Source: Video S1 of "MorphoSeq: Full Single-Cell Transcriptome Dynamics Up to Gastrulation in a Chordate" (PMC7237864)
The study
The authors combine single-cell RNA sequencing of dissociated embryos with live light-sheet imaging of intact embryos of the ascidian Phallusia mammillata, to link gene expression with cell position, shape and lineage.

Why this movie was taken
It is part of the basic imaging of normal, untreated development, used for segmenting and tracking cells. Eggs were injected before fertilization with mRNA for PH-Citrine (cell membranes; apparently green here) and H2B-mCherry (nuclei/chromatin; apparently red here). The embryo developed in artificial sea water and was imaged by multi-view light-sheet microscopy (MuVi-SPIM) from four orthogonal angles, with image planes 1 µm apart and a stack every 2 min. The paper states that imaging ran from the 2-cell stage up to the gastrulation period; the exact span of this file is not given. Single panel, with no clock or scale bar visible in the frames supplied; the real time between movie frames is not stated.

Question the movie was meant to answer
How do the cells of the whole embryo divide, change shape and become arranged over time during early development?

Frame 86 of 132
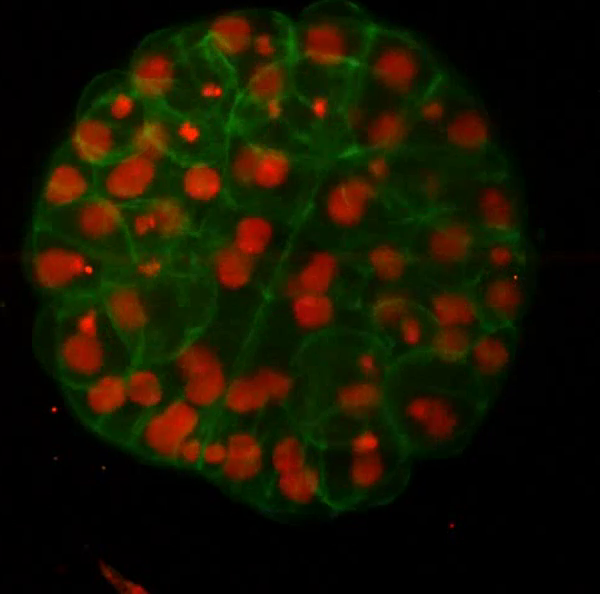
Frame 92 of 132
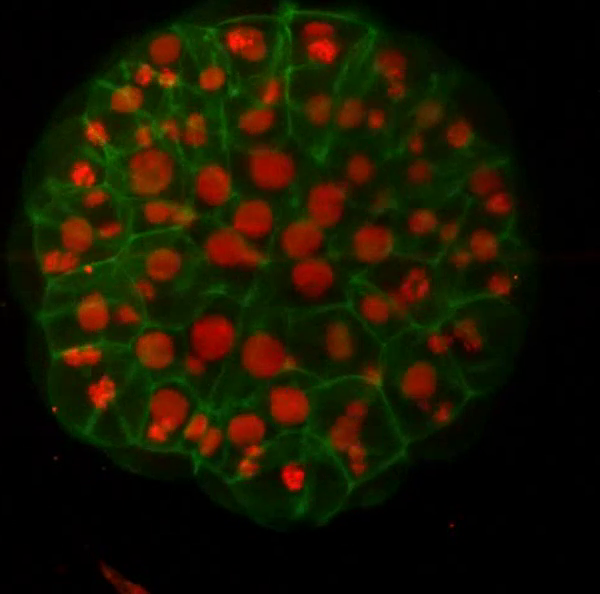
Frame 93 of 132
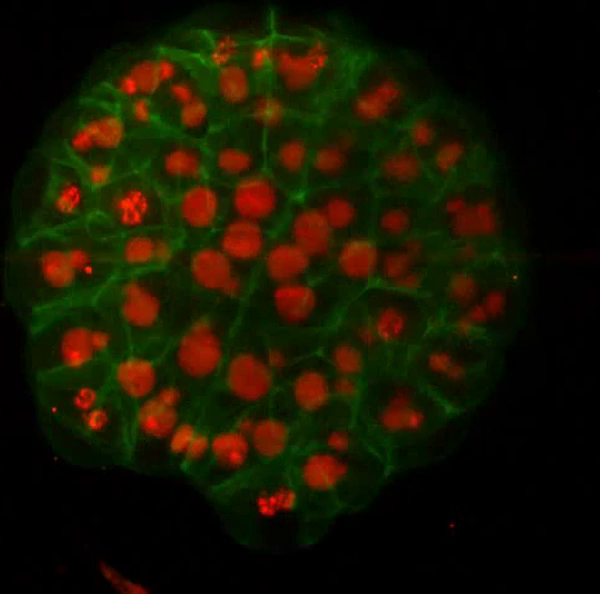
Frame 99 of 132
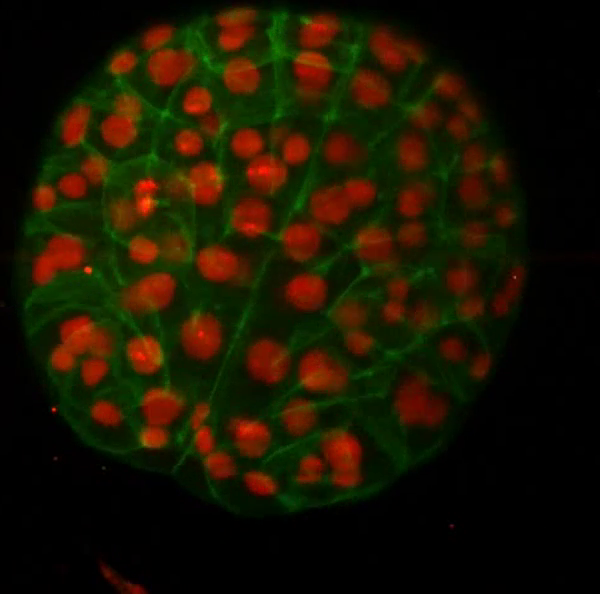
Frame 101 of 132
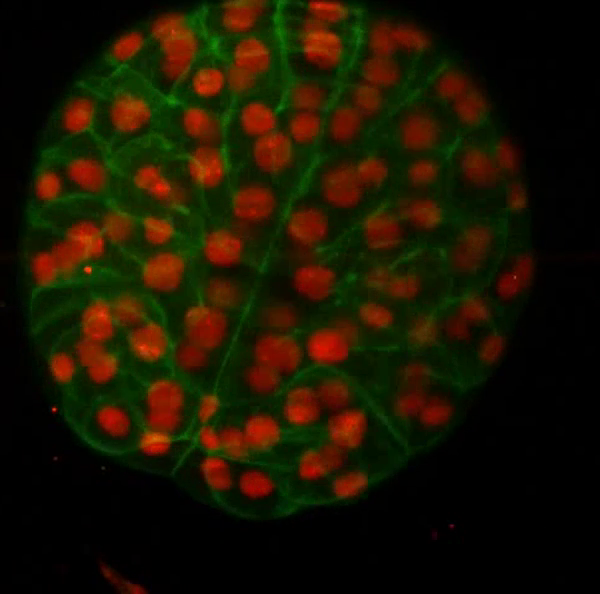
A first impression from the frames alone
The putative germline pair shifts from side by side to nearly in line along the midline. Frames: at 86-87 the two small nuclei sit next to each other across the midline. From 94 and clearly at 98-109 one lies anterior to the other, nearly along the midline contact, and both are elongated. Neighbouring larger nuclei keep an approximately mirrored layout. The notes record that the pair stays small and undivided, but not this loss of mirror arrangement. Inference: the cells may slide past each other as neighbours squeeze them, possibly with a consistent handedness, before being internalised. Rolling plus a tilt could mimic it if the two cells lie at different depths, and the embryo does roll in this interval.

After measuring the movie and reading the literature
Paired germ cells lose their side-by-side symmetry
In one sea-squirt embryo the two small cells at the germ-cell position start side by side across the midline and, as gastrulation begins, appear one behind the other while two pairs of larger cells around them stay roughly mirrored; this is one pair in one embryo, seen in flattened images without depth.

First, what could not be tested: there is no depth, no midline at the exact level of the germ cells, no contact area and no second usable embryo. Everything below is one pair in one embryo.

The ascidian embryo is known for mirror-image cell placement, and the source paper draws the two germ-line cells side by side at the 64-cell stage. In this movie two small nuclei appear at frames 69-73, each beside a larger sister, as expected from the unequal division of B6.3. They can be followed without visible division to about frame 116. B7.6 identity is an inference.

The change is in the pixels. In 8 of 8 frames from 86 to 93 the pair lies across the midline (63 degrees or more); in 11 of 11 measured frames from 98 to 109 it lies under 45 degrees from the anterior midline. The offset along the midline grows from about -6 to 35 px, a tenth of the embryo, mostly at frames 97-100 and not at the jumps at 93, 101 and 104.

Is it only the view? The embryo rolls, since debris is still while cells move. Against a pure view change, the midline keeps its angle and two of two mirrored control pairs are within 5 degrees of square from frame 100. Against my reading, the midline bends: relative to the posterior midline membrane the pair is oblique, about 40 degrees, with 25-29 px offset and 20-24 px left-right separation. The midline also thins only modestly when I call it edge-on. So 'staggered' is better supported than 'in line', and since the nuclei overlap at frames 94-98, part of the stagger may be in depth.

Sliding, squeezing by neighbours and handedness are untested. The second live movie shows no identifiable pair and the segmented one ends too early.

The source paper does not describe the stagger in the passages read, but its Fig S6E and S6G plot the two future germ cells with unequal apical surface at the 64-cell stage, about 0.32 and 0.20, after near equality at 32 cells. If these are the left and right cells, an inequality of the pair is already in its data. The nearest related paper opened shows that B7.6 sheds a lobe in Ciona gastrulae without dividing; others report inward movement and overall lineage symmetry. What is left as new is the time course in a single embryo. It may be ordinary packing or chance, and deserves a quick check in existing segmented stacks.

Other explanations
1. Depth stagger turned into apparent anterior-posterior offset by pitching (about 0.45 as a contributor; overlaps with the best explanation). For: nuclei overlap in projection at f94-98 and the embryo moves. Against: the rise at f97-100 is not at the view jumps. Still a loss of mirror arrangement, but timing and 'anterior' would be wrong.

2. View change only, cells truly mirrored (about 0.25). For: rolling, flattening, bent midline, oblique rather than in-line axis against the posterior membrane. Against: 25 px or more offset with either midline, and square controls. Needs 3D stacks.

3. Wrong identity or nuclei swapped (about 0.05). Against: small size, seen in every frame 86-109.

4. Consistent handed rotation (about 0.06): one embryo, cannot be tested.

5. Chance irregularity of this embryo (about 0.3 as cause): nothing here separates chance from rule.

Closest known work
Nearest opened: PMC11094015 (Ciona): B7.6 do not divide but repolarise and shed a lobe during gastrulation. Same cells and stage; no statement found on the left and right cells becoming staggered. Its figures and movies were not viewed and could show it.

PMC5927453 (opened; Halocynthia): germline cells migrate internally in gastrulation and end near the tail tip; no arrangement of the pair in the passages read.

PMC4690324 (opened; Phallusia 4D lineage): highly symmetrical lineage tree; no stagger in the passages read.

PMC12169852 (opened): no match for germ, B7.6 or bilateral.

PMC8276506 (search result only): Ciona left-right axis specified at the neurula stage.

Left as new: only the time course of the projected stagger of one pair in one embryo.

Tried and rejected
Looked for the pair in mmc3 and mmc4: not identifiable or ends too early. In-plane rotation rejected by constant midline angle. Splices at 93, 101 and 104 do not explain the rise. General skew of left-right pairs rejected by 2 of 2 control pairs. First centroid tracking merged the nuclei at f94-98; replaced by a two-nucleus fit. The posterior-midline test came out weaker than the anterior one and lowered the probability. Posterior fits before f101 hit search limits or have low scores and were not used. Wide control pairs were not used because pairing was uncertain. Searches match only titles and abstracts.

